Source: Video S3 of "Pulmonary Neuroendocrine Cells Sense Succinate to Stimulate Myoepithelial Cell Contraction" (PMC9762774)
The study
The authors study local control of airway submucosal glands, which make much of the mucus that defends the lung, in pigs and humans. They examine rare sensory cells in the glands, the myoepithelial cells wrapped around the glands, and candidate chemical signals between them.

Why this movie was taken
It tests the response to ATP of primary myoepithelial cells isolated from tracheal submucosal glands of 1 to 2 month old pigs and cultured for 4 days on Matrigel. Cells were loaded for 30 minutes with Fura-2, a ratiometric calcium dye, and imaged at 340 and 380 nm excitation every 3 s. The single panel shows the 340/380 ratio in false colour; a higher ratio means higher intracellular calcium. No colour key is printed, so which hues mean high ratio is not stated. The on-screen label "0.1 mM ATP" marks ATP addition. The printed clock runs from 00:00:00 to 00:03:00 (3 min, 61 frames). Scale bar 50 µm.

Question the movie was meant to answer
Does intracellular calcium in a myoepithelial cell change when ATP is applied, and if so, when and where in the cell?

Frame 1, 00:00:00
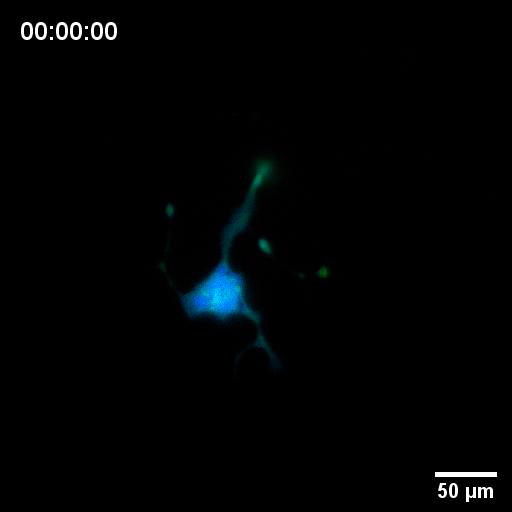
This is a single resting myoepithelial cell from a pig tracheal gland, with no ATP label yet on screen. In the gland, such cells wrap around the secretory tubules and acini, and when they contract they are thought to squeeze mucus toward the duct. Here, freed from its neighbours on Matrigel, the cell keeps a stellate form: a cell body about 50 µm across, one stout process nearly 90 µm long, a shorter forked one, and a fine beaded strand. The small bodies nearby may be varicosities or tips of processes too thin to see, or fragments of other cells.

In other contractile cells, ATP acts on P2Y receptors, which release calcium from the endoplasmic reticulum through IP3, or on P2X channels, which admit it from outside. Calcium–calmodulin then activates myosin light-chain kinase and so contraction. The experiment asks whether ATP, a candidate local signal in the gland, can start this sequence.

Fura-2 fills the cell body and processes, so both can be followed. The ratio is fairly even across the cell body and differs toward the process tips, but without a key its direction is unknown, and weak dye signal in thin processes could contribute. This frame serves as the baseline; one time point cannot show whether calcium is steady.

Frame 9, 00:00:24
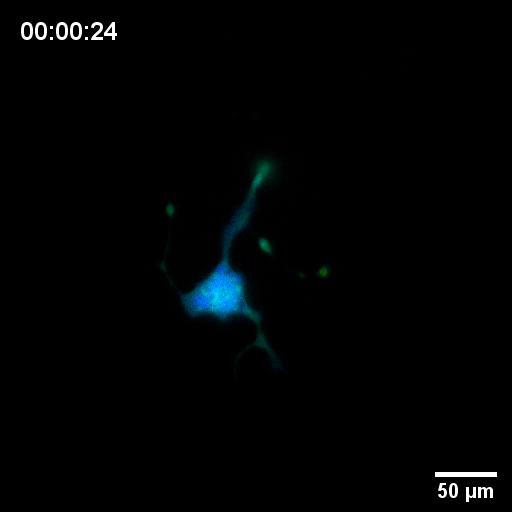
The unstimulated cell holds its calcium nearly steady: across 24 s, with no ATP label yet, the Fura-2 ratio in the cell body keeps the same level and pattern, with no spike, wave or oscillation. Resting calcium in such cells is generally kept low by pumps that return it to the endoplasmic reticulum or export it, balancing slow leaks. This supplies the steady baseline that the first frame alone could not, so a later large change would be hard to dismiss as spontaneous activity, at least over this short window.

In the last frame, the forked process and some of the small bodies shift slightly toward the ratio seen at the tip of the long process. Similar small flickers occurred earlier in thin, dim parts, so this is probably noise, though later frames must exclude an early calcium change there. The cell body and processes keep their outline, so there is no sign of contraction at rest.

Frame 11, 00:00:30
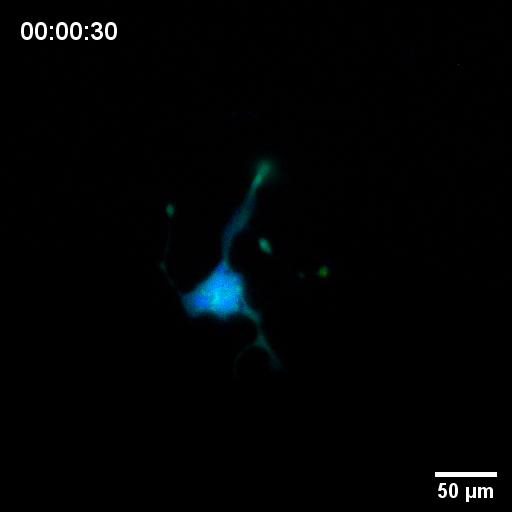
The myoepithelial cell is still at rest. Over these 6 s, with no ATP label yet, the Fura-2 ratio in the cell body and long process stays within its earlier flicker, and the outline shows no shortening. Calcium leak and removal therefore still appear balanced, and the quiet baseline now extends to 30 s.

The slight shift noted earlier in the forked process neither grows nor spreads into the cell body; by now the process has drifted partly back. A calcium release that recruited neighbouring IP3 receptors would be expected to build up or travel within a few seconds, so this favours noise from the weak dye signal in thin processes, though a very small local calcium change cannot be ruled out. The steady difference in ratio between the cell body and the long process's tip is thus part of the resting state and should not be counted as a response to ATP.

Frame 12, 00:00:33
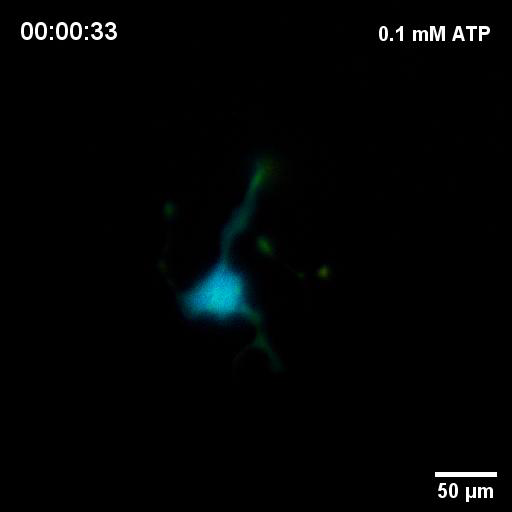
The myoepithelial cell may be starting to respond to ATP: in the first frame carrying the ATP label, the Fura-2 ratio shifts in the cell body, both processes and the small bodies nearby, all in the same direction and beyond the earlier flicker. No front is seen crossing the cell body. The forked process and the small bodies shift two to three times as far as the body, as expected if ATP acts over the whole surface and thin parts, with much membrane for little volume, load faster. The colour order of common ratio scales would make this a calcium rise, but that is a guess without a key.

The cell's edges also blur and its thin parts dim, so disturbance from adding the solution could exaggerate or explain the shift, especially where dye signal is weak. A response should grow or persist once focus recovers. The outline shows no clear shortening.

A faint strand links the small bodies beside the cell, favouring varicosities on a thin process over loose fragments, though its owner is unclear.

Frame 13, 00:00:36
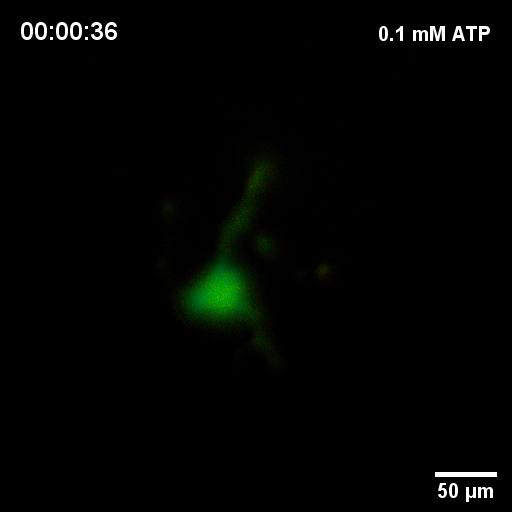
The myoepithelial cell is now probably mounting a real calcium response: within 3 s the Fura-2 ratio in its body moves about five times as far as in the previous step, far outside the resting flicker. The long process, the forked process and the small bodies shift the same way, so the signal reaches the whole cell and is not confined to the cell body.

The body's middle and flank shift by nearly equal amounts. The flank still differs from the middle, but it did so at rest, so this is mostly an inherited offset rather than a late response. The base of the long process moves slightly less. Nearly uniform release through IP3 around a central endoplasmic reticulum, or entry through P2X channels over the surface, could both act this fast.

The cell is at its blurriest, yet blur alone should largely cancel in a ratio, and it would not be expected to carry the thick body so far. The long process keeps its length, so there is no clear contraction yet, though blur would hide a small one.

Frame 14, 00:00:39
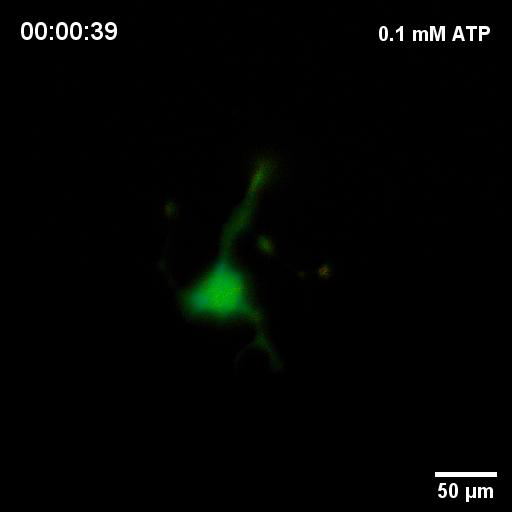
The calcium response in the myoepithelial cell outlasts the disturbance of ATP addition: as focus improves, the shifted Fura-2 ratio persists through the cell body and processes, which makes blur an unlikely cause. The fast phase in the body has ended. Its middle has already eased back slightly, suggesting that pumping now matches or just exceeds release or entry, though sharper focus could account for so small a step.

The flank and the base of the long process ease back too and now show sharper borders. The flank already differed from the middle at rest, so denser stores need not be invoked; dye behaviour or thickness could set that offset.

The small bodies behave differently: those beside the cell shift further in the direction of the response, the farthest one most, while the body does not. A fine strand joins others to the cell's flank, so these are probably its own varicosities. A slower peak there is possible, although weak dye signal makes their ratio uncertain.

No process has visibly shortened.

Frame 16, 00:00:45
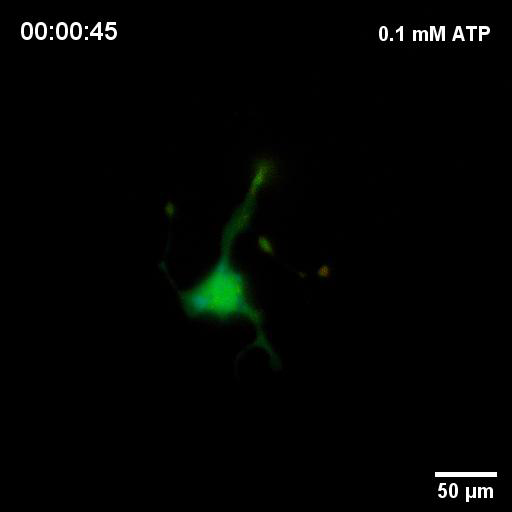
The myoepithelial cell holds a brief calcium plateau and is just beginning to recover. Twelve seconds after the ATP label appeared, the Fura-2 ratio in the middle of the body stays close to its level 6 s earlier, with only a slight move toward rest. Calcium removal has probably caught up with supply. The supply could be IP3-driven release, entry through P2X channels, or store-operated entry that refills the endoplasmic reticulum; the movie cannot separate these without calcium-free medium or blockers.

The flank now resolves into a compact patch that moves back toward rest faster than the middle, roughly doubling the difference that separated them before ATP. A slow wave would be expected to fill such a patch, not to leave it recovering first, so local calcium handling, thickness or dye compartments fit better.

The long process's tip stays shifted, and the outlying small bodies reach or approach their largest shift only now, 6 to 9 s after the body's, although their weak signal makes ratios noisy. No process clearly shortens while focus is still recovering.

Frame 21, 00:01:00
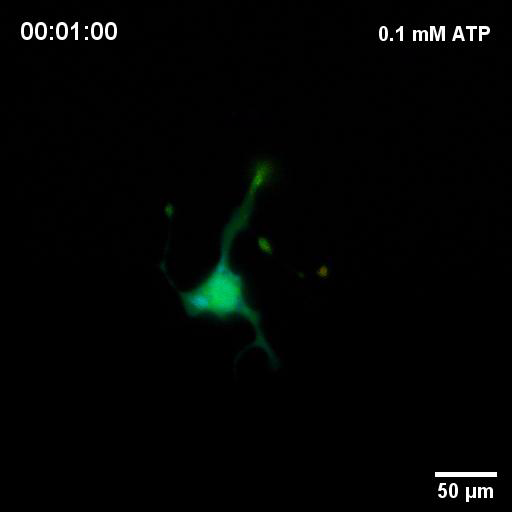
The myoepithelial cell is clearing its calcium signal and may be starting to tighten. The Fura-2 ratio in the body and processes drifts slowly back toward its resting value, most noticeably over the last 6 to 9 s; a little over a third of the body's shift has now reversed, whereas the shift itself took about 6 s.

A fast onset and slow decline fit calcium release or entry fading while pumps return it to the endoplasmic reticulum or export it. Store depletion, receptor desensitisation or breakdown of ATP by surface enzymes could each reduce supply; the movie cannot separate them.

The flank patch is nearest to rest, partly because it started from a different resting ratio and partly because it recovers a little faster; the rounded middle is slower. The long process's tip and the outlying bodies also edge back, so recovery is cell-wide but incomplete.

The bend of the forked process moves about 1 µm inward and the body's outline draws in slightly. This could be the first contraction, following the calcium shift by about 15 to 25 s, but recovering focus could also sharpen the outline.

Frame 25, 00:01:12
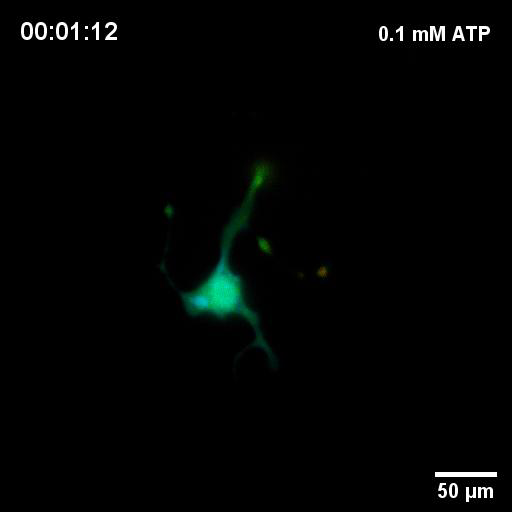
The myoepithelial cell keeps clearing calcium while it visibly contracts. The Fura-2 ratio in the middle of the body moves back toward rest in small steps over these 12 s, narrowing its difference from the flank patch, although it remains clearly shifted 39 s after the ATP label appeared. The gradual return fits pumps outpacing a waning supply. The label remains and no washout is marked, so the cell is probably recovering with ATP still present, unless surface enzymes have broken much of it down.

The bend of the forked process slides about another micrometre toward the body and the body's projected area shrinks by a few per cent, while the small bodies beside the cell barely move. That argues against drift. Calcium–calmodulin activation of myosin light-chain kinase is a probable cause, since phosphorylated myosin can keep pulling after calcium has begun to fall, though the movie does not report myosin.

The long process's tip and the nearer small bodies change little in ratio, while the farthest body flickers without a clear trend. No second calcium rise appears.

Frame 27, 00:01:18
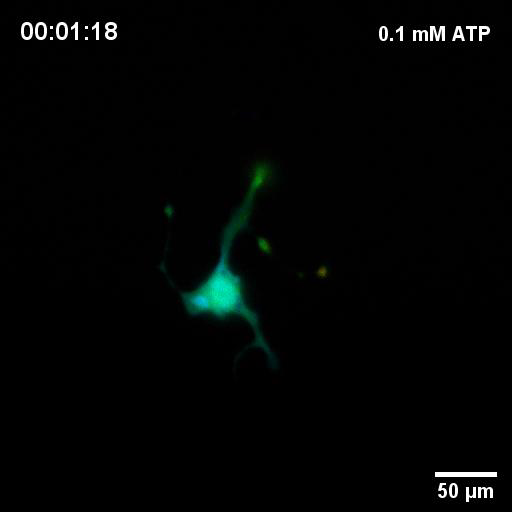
The myoepithelial cell is still clearing calcium and still drawing in, 45 s after the ATP label appeared. The Fura-2 ratio in the rounded middle of the body takes another small step toward rest, and the flank patch and process bases move slightly the same way. A little over half of the body's shift has now reversed, with no rebound, as expected if pumps and exchangers modestly outpace whatever release or entry persists. A strong sustained influx now looks less likely, though a weak one could be prolonging the decline.

The long process's tip changes only slightly. The farthest small body ends slightly closer to rest, but this is within its earlier flicker.

The forked process's bend continues to straighten and move inward, by roughly half a micrometre in 6 s, and the body becomes slightly more compact. Tension therefore appears to build while calcium falls. Adhesion to Matrigel probably limits the movement, because the cell must pull against its own attachments. The ratio reports the calcium signal, not force, so the link between them remains an inference.

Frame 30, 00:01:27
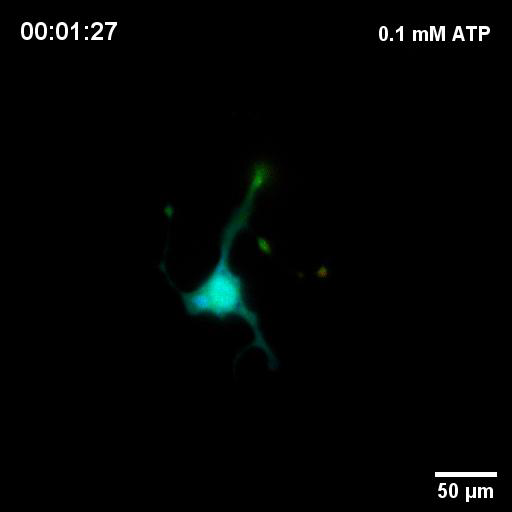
The myoepithelial cell continues to clear calcium smoothly, 54 s after the ATP label appeared. The Fura-2 ratio in the rounded middle of the body moves steadily toward rest over these 9 s, and the base of the long process and the flank patch edge the same way. About two thirds of the body's shift has now reversed.

The decline has so far run without a second peak. In other cells, weak stimulation of P2Y receptors often gives repeated calcium spikes, whereas strong stimulation tends to give one peak and a decay. In rat lacrimal myoepithelial cells 0.1 mM ATP gave the largest calcium response of the doses tested [PMC8458779], so this single transient would fit strong stimulation, but a minute is too short to exclude slow oscillations.

The long process's tip and the small bodies show no clear recovery beyond flicker. The tip already differed from the body at rest, so its present difference overstates any calcium still to be cleared.

Contraction continues slowly. The forked process's bend now lies about 3 µm inward of its resting place, and the flank's edge has begun to retract.

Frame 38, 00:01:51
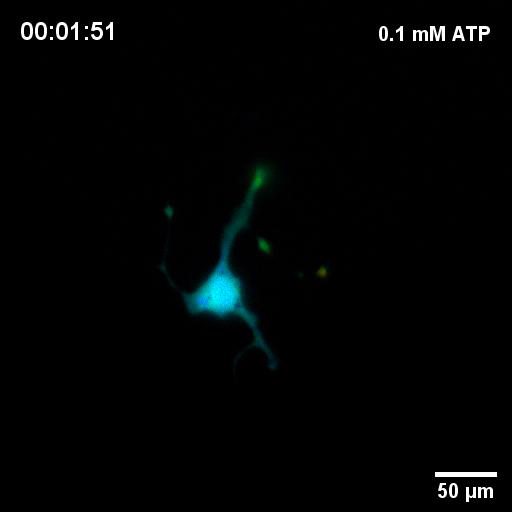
The myoepithelial cell is still clearing calcium 78 s after the ATP label appeared, and the recovery now reaches its outermost parts. The Fura-2 ratio in the middle of the body drifts smoothly toward rest over these 24 s, while the flank patch, already closer to rest, changes less and stands out less. Removal that slows as calcium nears its resting level would produce this convergence, without requiring a distinct type of pump in each region.

The shaft of the long process moves the same way, and its tip and the small bodies, which showed no clear recovery at 1:27, now do so modestly. Their return alongside the body fits one cell-wide transient, although the farthest bodies' link to this cell remains uncertain. Calcium extrusion across their own membrane probably contributes, since diffusion along such thin strands to the body would be slow. No second peak appears.

The contraction is now plain. The flank's edge has pulled in about 4 µm from rest and the forked process runs straighter into a more compact body, whereas the small bodies have moved only about 1 µm. Tension therefore seems to outlast most of the calcium signal.

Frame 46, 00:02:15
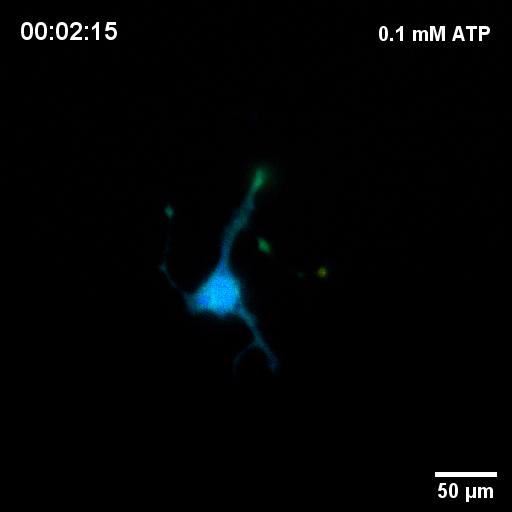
The myoepithelial cell brings the calcium signal in its body back to the resting level, 102 s after the ATP label appeared. The Fura-2 ratio in the rounded middle moves steadily toward rest with no obvious slowing over these 24 s and ends at its value before ATP, so pumps and exchangers have outpaced any remaining supply.

The body's resting pattern is also returning. The middle again sits slightly ahead of the strip beside the flank patch, as it did before ATP, so this contrast is probably set by dye behaviour or thickness and not by leftover calcium. The patch remains faintly distinct.

The long process's shaft and the forked process are close to rest too. The long process's tip and the nearest body beside the shaft are still short of it, and the farthest body remains well short. The ATP label still shows and no second peak appears.

The contracted shape persists: the flank stays pulled in and the forked process stays straight although the body's calcium signal has gone. Myosin held on by slow dephosphorylation could explain this, as could an adhesion that has let go. The shaft of the long process also becomes slightly uneven in outline.

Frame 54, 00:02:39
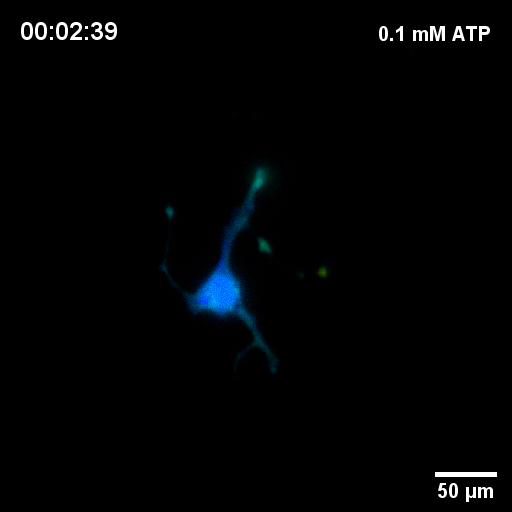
The myoepithelial cell carries its Fura-2 ratio past the resting level, 126 s after the ATP label appeared. The body was already back at its starting ratio 24 s ago and has moved on in small steps without reversal; the long process, its tip and the fine strand have passed their starting values too. Plasma-membrane calcium pumps that stay activated after a calcium peak could lower calcium below its earlier level. Dye bleaching or background could also shift the ratio, more so in thin parts.

Within the body the middle, the strip beside the flank patch and the patch itself keep the same order as before ATP, so no region of the body is clearly holding back calcium. The nearest body beside the shaft has just reached its resting ratio, while the farthest one still has not.

The forked process does not follow: its end shifts the other way over these seconds, back to about its resting ratio, but its ratio has flickered that much before, so this is not evidence of a new calcium rise.

No second peak appears. The cell stays contracted, with the flank and the forked process holding their pulled-in positions.

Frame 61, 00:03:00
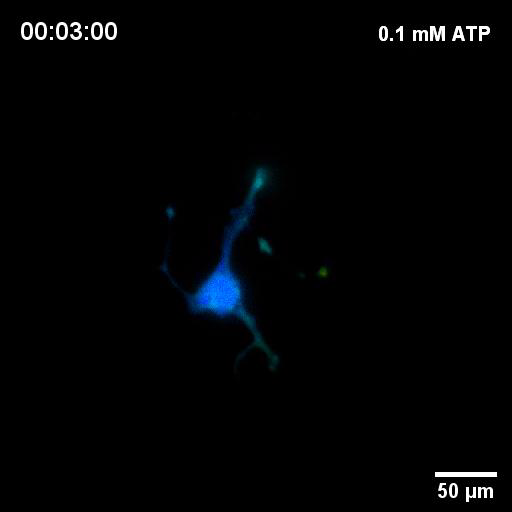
The myoepithelial cell ends the movie recovered and still contracted, 147 s after the ATP label appeared. The Fura-2 ratio in its body, already past its starting value, barely moves over these 21 s, so the calcium transient is over there. The long process's shaft and tip and the small bodies keep drifting the same way, and only the farthest body has not regained its resting ratio.

The forked process differs: its end moves further the other way and now lies slightly beyond its range before ATP. A small local calcium rise is possible, but its dye signal is weak, its branch point stays within the resting range, and the body does not follow.

A small outgrowth appears on one side of the long process's shaft in the last 15 s and reaches about 4 to 5 µm. It may be a bleb driven by internal pressure in a contracted process, or a new protrusion; the movie cannot tell.

Overall, this cell shows one transient, with onset within seconds of ATP addition and slow decline, followed by modest contraction. This supports ATP sensitivity in the myoepithelial cell itself, but one cell without a vehicle control or blockers cannot identify the receptor or calcium source.

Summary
Myoepithelial cells wrap the airway gland acini and are thought to squeeze out mucus when calcium activates their myosin. This isolated cell holds a steady Fura-2 ratio until ATP is added (label at 0:33). The ratio then shifts through the whole cell, most strongly in the body at 0:36, lingers near that level until about 0:45, and falls while the label remains. The body is back at its resting ratio by 2:15 and then drifts slightly past it. The fast onset fits P2Y-driven store release or P2X entry; the slow decline fits pumps outpacing a waning supply. No second peak appears.

The cell also contracts. From about 0:50 to 1:00 onward, as the ratio falls, the bent forked process straightens and moves inward (about 3.5 µm by 1:51), the flank retracts about 4 µm, the long process's tip comes several micrometres closer, and the body ends a little over a tenth smaller in projected area. Small bodies nearby move 2 µm or less, so drift is unlikely, and equally sharp frames before and after agree, so focus is not the cause. The shape persists to 3:00, after the body's calcium signal has gone.

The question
Yes: calcium changes, almost certainly as one transient rise. The movie answers "when" clearly for this cell: steady from 0:00 to 0:30, shifting at 0:33, largest in the body at 0:36, about a third reversed by 1:00, two thirds by 1:27, and back to rest at 2:15. It answers "where" partly. The body, both processes and the small bodies respond. The middle and flank of the body shift by similar amounts, and the flank patch, already different at rest, recovers sooner. The small bodies shift further than the body at 0:33 and reach their extreme 6 to 9 s after it, but weak signal, blur at 0:33 to 0:36 and 3 s sampling hide any starting point or wave. No key is printed, so the direction is inferred from the usual order of ratio scales. The displayed brightness also falls by about a fifth and returns with the ratio, which fits a calcium rise if brightness follows the dye's 380 nm signal. One cell without a vehicle control cannot fully exclude a response to the addition itself. In rat lacrimal myoepithelial cells, ATP raised calcium and P2 antagonists blocked it [PMC8458779].

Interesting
1. Contraction trails calcium. Tightening becomes measurable 15 to 25 s after the body's peak and outlasts the signal, possibly because myosin stays phosphorylated. Confidence is moderate to high for the shape change, moderate for myosin as cause; loosened adhesion could contribute. In the paper's Video S4, cells given ATP draw in and round up over the next 10 min, whereas cells pretreated with the P2Y1 antagonist MRS2500 change little, which points to P2Y1 for contraction but does not show calcium. Test here with MRS2500, vehicle addition, blebbistatin and traction-force imaging.

2. Undershoot. The body, the long process and the fine strand end past their starting ratio, while the end of the forked process goes the other way and the farthest small body has not recovered. Calcium-activated plasma-membrane pumps may stay active after the peak, or the cell may have started slightly stimulated. Confidence is low, because bleaching and background distort ratios. Test with longer baselines, raw 340 and 380 nm traces, calibration and pump inhibitors.

3. Late outgrowth on the long process. A 4 to 5 µm bulge appears on its shaft in the last 15 s. It may be a bleb from raised internal pressure during contraction. Confidence is low, because it is dim and seen only at the end. Test with longer imaging, a membrane label and myosin inhibition.

4. Uneven body. The flank patch differs at rest, more so during recovery, and faintly at the end. It could be the nucleus or an organelle-rich region, or a dye compartment. Confidence is low. Test with nuclear and organelle stains and targeted calcium sensors.

